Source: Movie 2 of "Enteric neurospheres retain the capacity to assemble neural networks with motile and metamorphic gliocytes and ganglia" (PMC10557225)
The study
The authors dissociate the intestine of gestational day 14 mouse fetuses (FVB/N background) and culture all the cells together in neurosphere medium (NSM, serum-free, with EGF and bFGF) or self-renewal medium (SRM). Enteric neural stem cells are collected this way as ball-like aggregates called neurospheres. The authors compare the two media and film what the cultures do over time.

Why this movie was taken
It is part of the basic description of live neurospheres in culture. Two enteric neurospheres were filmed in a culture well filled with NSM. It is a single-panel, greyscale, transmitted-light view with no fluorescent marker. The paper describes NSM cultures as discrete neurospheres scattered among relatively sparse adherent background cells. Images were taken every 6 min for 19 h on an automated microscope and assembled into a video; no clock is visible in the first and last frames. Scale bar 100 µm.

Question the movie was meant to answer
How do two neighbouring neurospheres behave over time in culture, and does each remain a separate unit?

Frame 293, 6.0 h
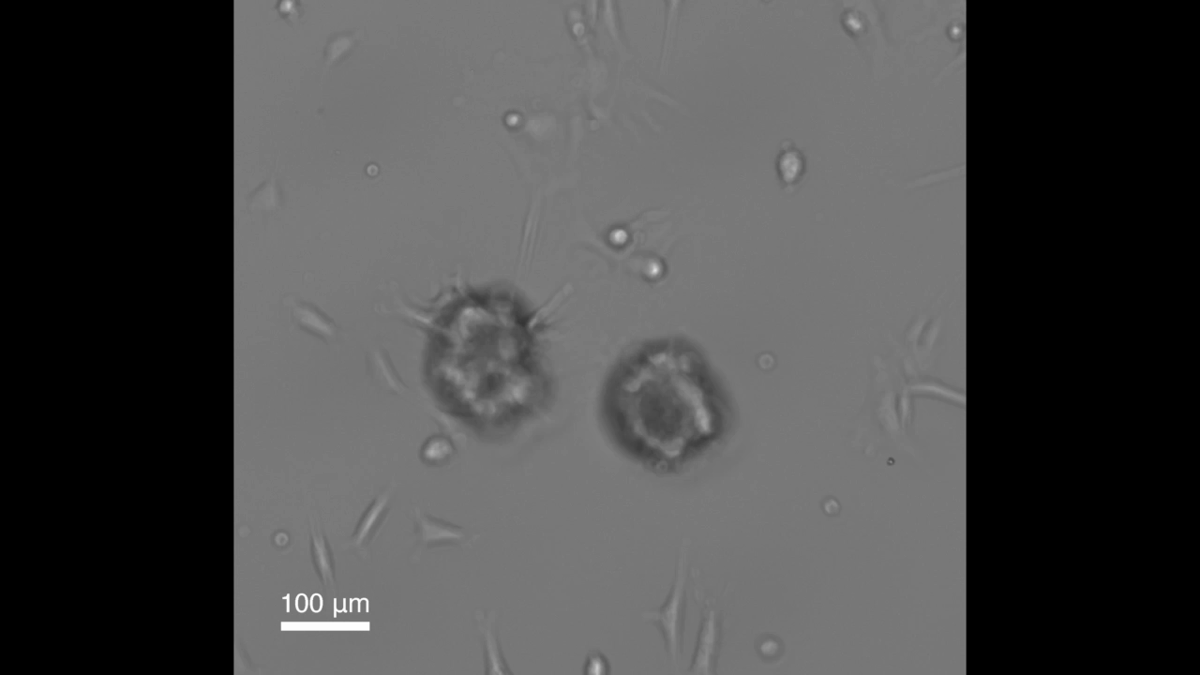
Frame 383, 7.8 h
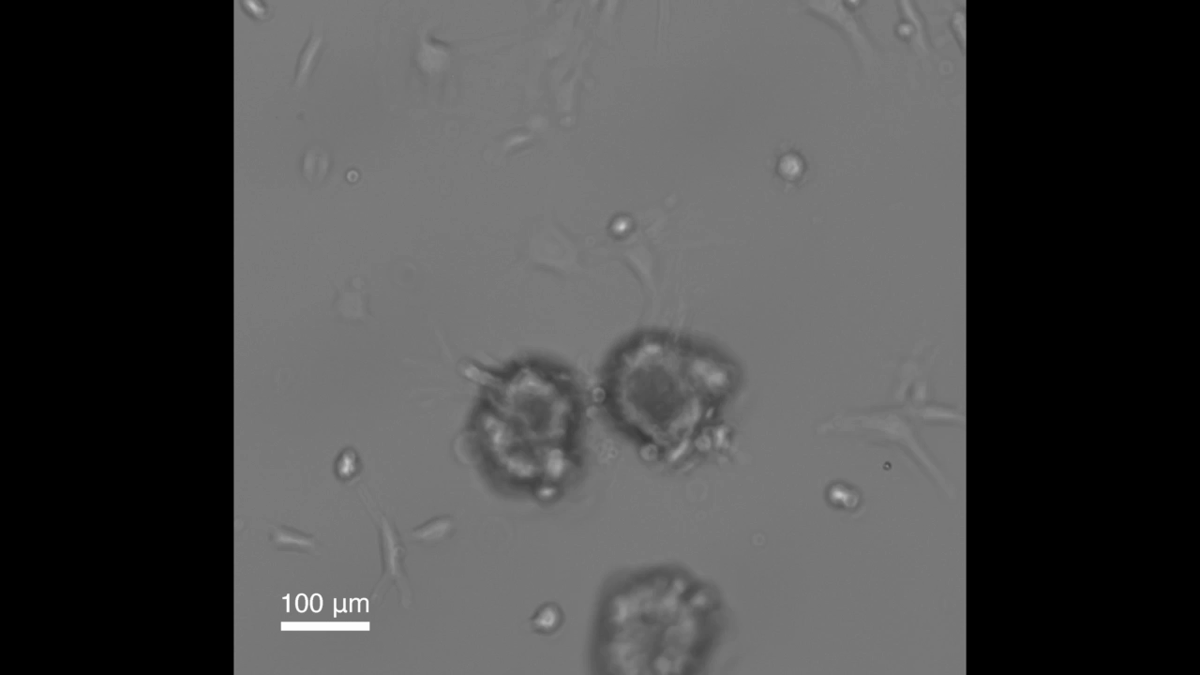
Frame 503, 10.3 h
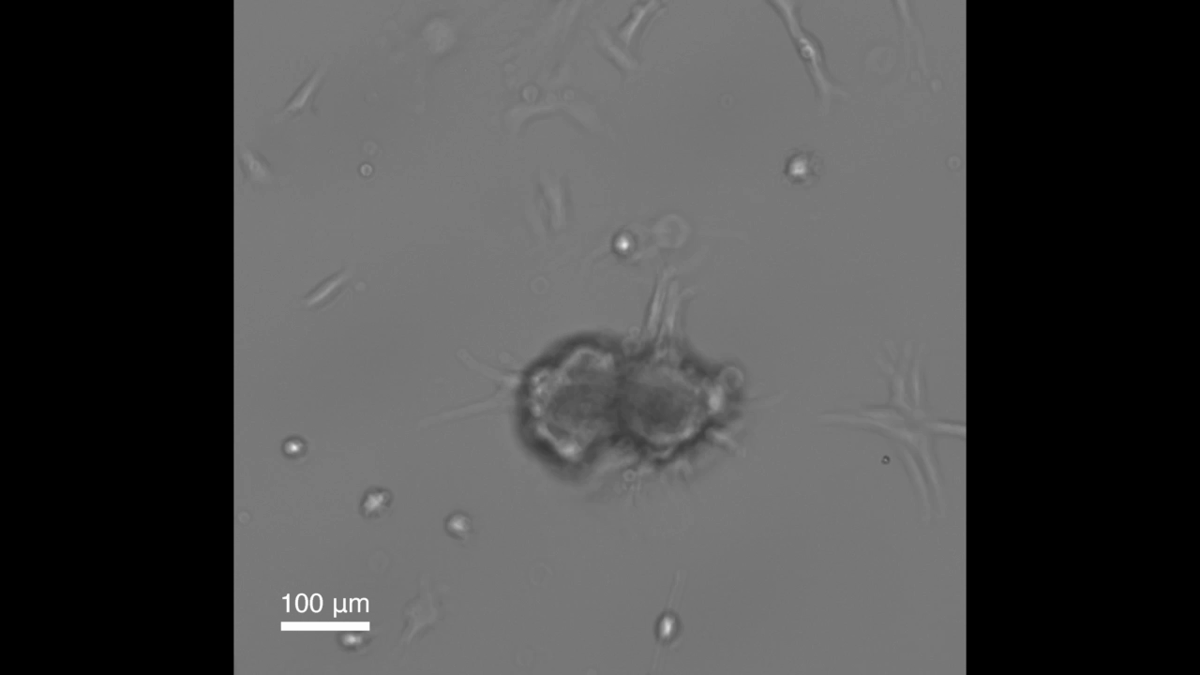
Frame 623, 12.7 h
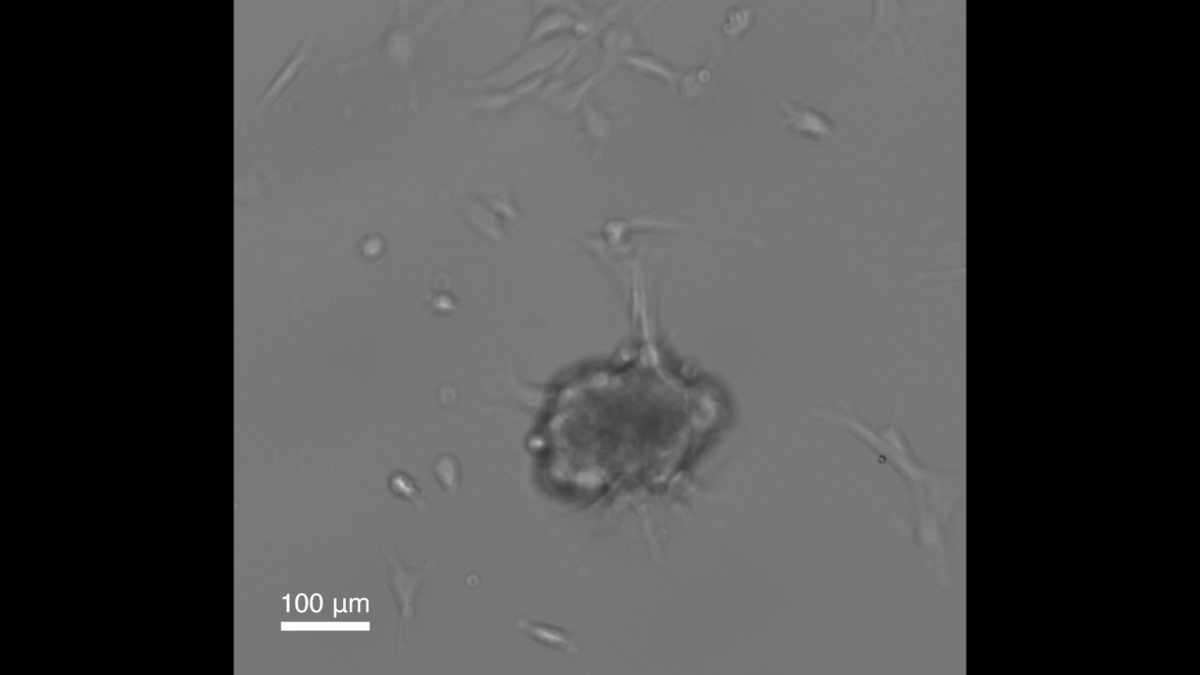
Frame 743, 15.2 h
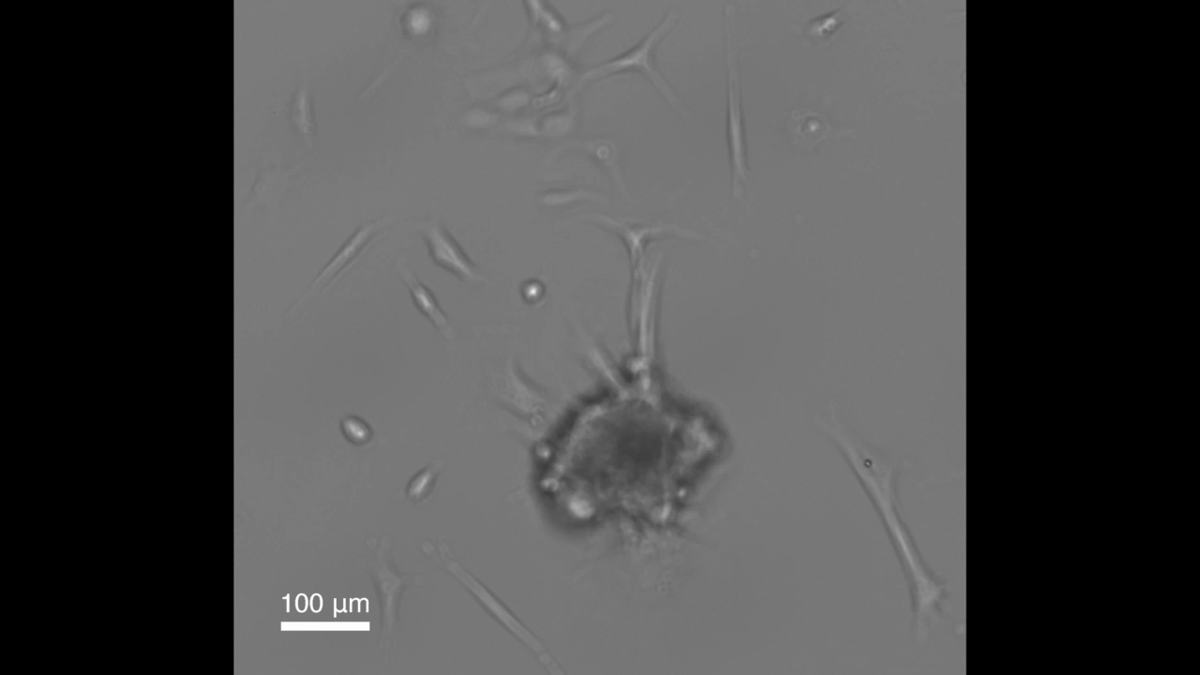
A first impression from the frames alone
A gap cell stays rounded for hours, then respreads and becomes the strand's anchor. Seen: two bright round cells replace the gap spindle cell and its neighbour at 6.0 h. In the sampled images from 6.5 to 10.3 h a single bright round cell stays at nearly that position. It puts out processes at 10.8 h, is spread by 11.9-12.5 h, and the neighbour's upper bundle ends on it. The notes treat the early spindle cell and the later anchor as unrelated, but positional continuity suggests one cell, or its daughter, first contacted the compact sphere and later tethered the fused mass. Known: mitotic rounding usually lasts about an hour or less, so roughly 4 labelled hours rounded but adherent, followed by respreading, is unusual. Inference: loss of tension when the sphere let go may have caused the rounding, and new pull or matrix from the bundle may have triggered respreading.

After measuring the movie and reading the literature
A lawn cell stays round, then respreads
When a ball of gut cells moved away from a stretched cell on the dish, a round cell appeared at that spot, stayed there for four to five hours and then flattened where a strand from the fused balls came to anchor; this was seen once, and a cell that no ball touched rounded and flattened on nearly the same schedule.

Two tests went against the causal story. If losing a sphere link rounds lawn cells, other losses should show it: I viewed three and only this one left a rounded cell at the spot, though the other two are poorly visible. If hours of rounding needed a lost link, unattached cells should not show it; yet one such cell, up and right, was compact in 46 of 46 images from 281 to 551 and respread by 623-647.

The central part of the observation is nevertheless real. The movie holds about 157 distinct images. Before fusion a spindle-shaped lawn cell reaches the left sphere. From frame 299 to 593 one bright round body was found in 50 of 50 images at almost one place, and none shows it replaced. The rounded phase, frames 293-527, is 40 images: about 4 h at the stated interval or 4.8 h on the labels. The body then elongates, dims and becomes part of a T-shaped structure where the strand ends until about frame 905.

A mechanical start is plausible. Between 281 and 293 the left sphere moved about 49 µm while the right sphere barely moved. A rod-like stump remained on the sphere, and the round body lay about 45 µm back. That the link broke and the body recoiled is inference. Large relative steps also occur earlier, in 203-245, so step size alone is weak evidence.

The images are misaligned mosaics: one dish speck appears twice in frames 53 and 287, and parts of the field shift independently. The second round cell, seen in one image, may be a duplicate, and the flattened neighbour looks spread one image later. Elongation began at 527-533, before strand tips clearly arrived at 557-563, although most flattening followed contact. Renewed pull is not shown to be the trigger.

Identity is secure only in the middle. The spindle-to-round change falls in one image interval, and after 671 the body overlaps strand cells. Tension and cause are untested.

The source passages and Figs 1-4 do not report it. Three other movies, sampled by eye, show nothing comparable but do not film a sphere detaching. The nearest paper opened, PMC10165398, already describes non-mitotic rounding after adhesion loss. What is left is a single example, lasting hours beside a neurosphere, of a known kind of behaviour.

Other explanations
1. General rounding in this disturbed NSM lawn, independent of the spheres (about 0.35). FOR: a control cell up and right is compact in 46 of 46 images from 281 to 551 (median eccentricity 0.52), respreads by about 623-647 and no sphere touches it; debris and loose clumps repeatedly cross the field. AGAINST: the control shortened gradually and is larger, whereas the focal switch was abrupt and coincided with the sphere's move. Only 1 control cell was followed.

2. A loosely attached or dying round cell lodged on a different flat cell (about 0.15). FOR: flat sheets lie beside and under the body throughout; Movie 3 has small bright specks riding on cells for hours. AGAINST: the body elongates with its processes, dims and merges into a spread structure.

3. Mitotic rounding (below 0.05). AGAINST: 4-5 h, no division in 40 images, abrupt onset at link loss.

4. Stitching artefact (below 0.05 for the main body; about 0.5 for the second round cell at 293). FOR: doubled speck and piecewise shifts. AGAINST: the main body recurs in every following image; for the second, tile shifts from 281 to 293 mostly agree.

5. Strand contact triggered respreading (about 0.15). FOR: most flattening, 587-665, follows contact. AGAINST: elongation begins at about 527-533, before clear contact at about 557-563, though faint lamellae might have touched earlier; the control respreads without a strand.

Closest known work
Nearest: PMC10165398 (opened, passages): interphase HeLa cells round after partial enzymatic loss of adhesion, over about 15-20 min, leaving retraction fibres, and can respread. Same: non-mitotic rounding with residual processes. Different: enzymatic trigger. Left as new: one example of a lawn cell beside a moving enteric neurosphere that stays round and in place for 4-5 h and then lies at an anchor point.

PMC5988567 (opened, passages): colliding neural crest cells build tension across their contact and separate; ablated adhesions recoil. Different: single-cell pairs, no hours-long rounding in the passages read.

PMC6299284 (opened, passages): fibroblast traction drops when stretch is released and may not return to baseline. Different: adherent cells on stretched matrix.

PMC4370605 (opened, keyword passages): enteric neurosphere cultures; the passages returned contained nothing on fusion or lawn-cell links.

PMC3367915 (abstract only): optical-trap aggregation of neural progenitors; no lawn cell.

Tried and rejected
- Repeat of rounding at other link losses: came out against, 1 of 3.
- Specificity against an unattached cell: came out against; control compact in 46 of 46 images. An earlier tracker missed it in some images.
- Replacement of the round cell between 6 and 10.8 h: rejected by image-by-image tracking.
- Whole-field phase correlation: failed, locked onto the black borders; strip template gave low correlations, 0.28-0.54. Patch fields showed misaligned mosaics.
- Cell-to-control distance as a registration-free check: unreliable, steps up to 31 px.
- Sphere move as a stitching error: unlikely, since landmarks mostly agree between 281 and 293 and the position persists. But the sphere's relative position also stepped by up to 40 px per image in 203-245, where stitching shifts are mixed in, so step size alone proves little.
- Mitosis: no division in 40 images.
- Link cutting, force or lineage tests: cannot be run on this movie. Rounding was not quantified in other movies.

